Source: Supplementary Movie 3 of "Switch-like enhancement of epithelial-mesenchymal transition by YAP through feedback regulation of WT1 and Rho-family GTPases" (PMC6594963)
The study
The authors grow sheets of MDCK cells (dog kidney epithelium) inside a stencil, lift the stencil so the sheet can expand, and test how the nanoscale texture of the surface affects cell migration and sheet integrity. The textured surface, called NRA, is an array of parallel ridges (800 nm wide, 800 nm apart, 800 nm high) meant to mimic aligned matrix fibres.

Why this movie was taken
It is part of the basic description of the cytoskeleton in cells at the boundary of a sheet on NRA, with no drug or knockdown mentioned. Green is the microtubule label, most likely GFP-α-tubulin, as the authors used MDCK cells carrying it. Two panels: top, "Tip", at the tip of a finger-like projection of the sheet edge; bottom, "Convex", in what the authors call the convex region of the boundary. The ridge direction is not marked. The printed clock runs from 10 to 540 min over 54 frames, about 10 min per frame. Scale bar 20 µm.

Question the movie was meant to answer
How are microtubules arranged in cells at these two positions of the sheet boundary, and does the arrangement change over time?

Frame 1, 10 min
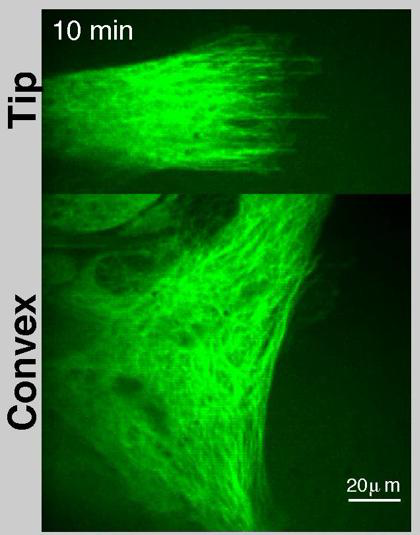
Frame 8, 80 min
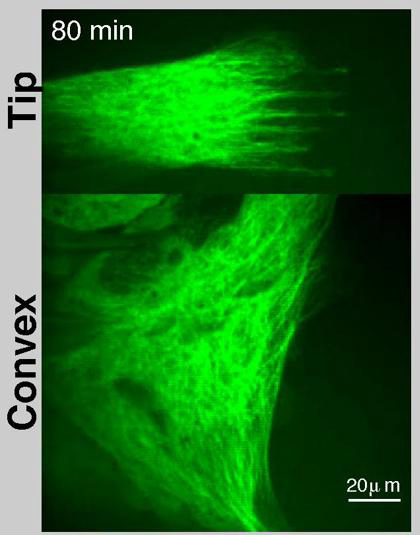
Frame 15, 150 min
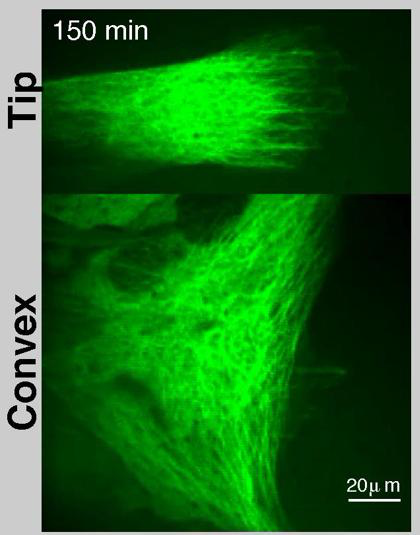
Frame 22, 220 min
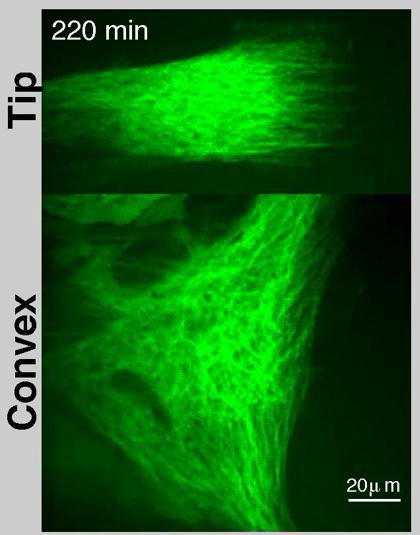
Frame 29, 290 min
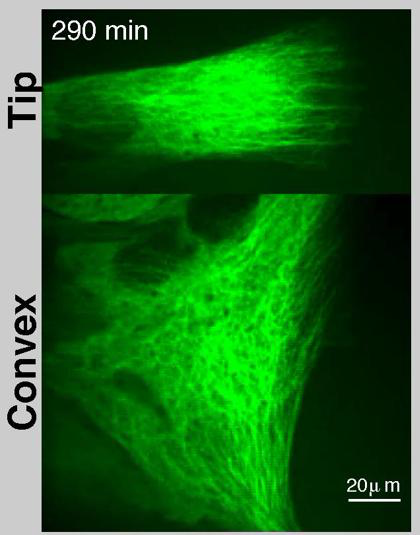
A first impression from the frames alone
Leading microtubule bundles seem to reuse the same lateral lanes for hours, spaced several ridge periods apart. Seen: bundles lengthen and shorten repeatedly but do not reappear at random places across the front. The middle lane stays at nearly the same lateral position from 10 to about 140 min. A lane toward the lower flank stays within about 2-3 µm from 10 to 280 min, even as the front advances. By eye against the scale bar, the clearest bundles at 10-80 min are very roughly 7 µm apart, against a ridge period of 1.6 µm. Known: grooves can guide protrusions and microtubules. Inference: if ridges set direction, something else chooses which ridges are used and remembers the choice after a retraction, such as surviving adhesions, a few stabilized microtubules, or deposited matrix. Competition between neighbouring protrusions could set the spacing. No note describes this lane memory.

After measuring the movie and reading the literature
Fingertip microtubule bundles keep their lanes for hours
In one kidney cell leading a finger of a spreading sheet on a ridged surface, six microtubule bundles kept their side-by-side order and spacing for hours while their ends grew and shrank, most simply because each bundle's base stayed in place and was carried straight forward.

What cannot be tested comes first: there is one tip cell, no flat-surface tubulin movie, no ridge image and no adhesion label. None of the three other movies opened shows tubulin. Any cause is therefore inference.

What is seen is clear. In this cell, six microtubule bundles at the front keep their lateral order and spacing for hours. The reader's two lanes stay within 2.3 µm over frames 1-14 and 2.7 µm over frames 1-28. Lanes defined in frames 1-10 predict 97% of 95 distal bundles in frames 11-28 after correction with the other panel's drift, against 34% by chance. In frames 29-54 the same test gives only 56% of 124; with the lanes' own common shift it gives 83% of 137. Without any correction it fails (3% and 15%), because the whole array shifts sideways. Profile correlation is 0.75 at 270 minutes; shifted profiles passed through the same alignment never exceed 0.33. Gaps are nearly empty, and artificial bundles placed there were found 54 of 54 times.

The 'memory' part is weaker. Distal ends disappear and return to the same lane 32 times, but in 138-148 of 158 lane-frames with no distal end, the bundle at the front edge is still there. Regrowth mostly starts from a standing bundle. Straight lanes and a front moving 3.5 µm/h then give lane persistence without a stored trace. In 10-20 lane-frames both parts are missing, so true erasure is not excluded. One lane lost its distal end for good, and a seventh was lost early.

Whether ridges or the cell hold the array is open: lanes follow the other panel's drift early, then slip by about 1 µm. That panel contains moving cells, so it is an imperfect marker.

Spacing is 5.4-9.0 µm by the movie's bar, or 3.4-5.6 ridge periods, and fairly regular (P = 0.016, five intervals). Supplementary Fig. 3c, apparently the same cell, has a bar that would shrink this about 2.9 times. Actin stripes in Movie 2 favour the movie's bar without proving it. Central neighbours lengthen together, which does not support competition.

The paper marks aligned bundles in one snapshot only. Stable directed protrusions on 800 nm ridges and groove-trapped microtubules are known. What remains new is following one cell's lanes for hours and the question of why these six tracks are used. Imaging ridges, paxillin and tubulin together through a brief nocodazole washout, on ridges and flat, would decide it.

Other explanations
1) A remembered ridge after true erasure (about 12%). For: 32 returns to the same lane, some after up to 13 frames. Against: the front-level bundle is usually still there, and lanes continue on new ground, where deposited matrix could help only within reach of earlier extensions. Residual adhesions stabilising a standing bundle are not excluded.
2) Cell-fixed bundle array, ridges giving direction only (about 15%). For: lanes move as a block, and in the second half no longer match convex-panel drift (56% in lane). Against: in frames 11-28 they match it to about 1 px (97%). The convex panel is itself moving cells, so it is an imperfect drift marker, and it is assumed to share the stage with the tip panel.
3) Imaging or moiré pattern (under 3%): lanes move with the specimen and tips extend independently.
4) Competition between neighbours: not supported. Central lane tips fluctuate together (r = 0.38-0.42), y 132 and 151 also (0.42); weak negatives only for the y 58 lane (-0.11 to -0.26). Regular spacing (P = 0.016) is compatible with lateral inhibition during set-up, which was before the movie.
5) Spacing tracks pitch: unresolved. 3.4-5.6 periods by the movie bar, 1.2-1.9 by the figure bar. Movie 2 margin stripes of about 4.3 px at about 2.6 px/µm fit the 1.6 µm pitch and Movie 3's bar gives a similar px/µm, favouring the movie bar; but no ridge-pitch peak was clear in Movie 3, and other Movie 2 regions gave other periods.

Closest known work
Nearest, opened: PMC5394287 (Ray 2017, passages). Same: 800 nm ridges; protrusions more stable and narrower in direction than on flat; adhesions confined to ridges or grooves, with adhesion spacing following pattern spacing at 700 nm or more. Differs: single carcinoma cells, no microtubule lanes over hours.
PMC6226003 (Tabdanov 2018, opened). Same: microtubules trapped in nanogrooves scaffold discrete aligned protrusions, lost with nocodazole. Differs: lateral position of individual protrusions over hours not seen in the passages read.
PMC5662575 (opened): protrusions guided individually by fibres, persistence set by adhesion lifetime. Differs: fibres, actin, paxillin.
PMC2995739 (opened): aligned fibroblast filopodia on nanogrooves.
PMC8257581 (abstract opening only): long-lived spatial memory of whole-cell paths.
Left as new: one cell's six-lane microtubule array followed for hours, sparse relative to ridges if the movie bar is right.

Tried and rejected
Tilted lanes: rejected, slopes near zero. Lanes fixed in raw image coordinates over the whole movie: rejected (3% and 15% in lane). A fixed-x shift at x=320 (+11.25 px) was discarded because it probably locked on to a neighbouring lane; the other two gave -6.5 and -7.75. First convex drift script failed, replaced by a tracker that passed a known-shift control. Ridge-pitch periodicity in the tip: several weak peaks, none decisive. Convex-edge spike (frames 13-22, y 372 to 369): one brief case, too short. Lower-flank threshold and tip-body tracking were not used as drift markers because they include narrowing and forward flow. Actin stripe persistence in Movie 2 was not measured. Distal returns were first counted as 35 including first appearances; corrected to 32 closed absences.

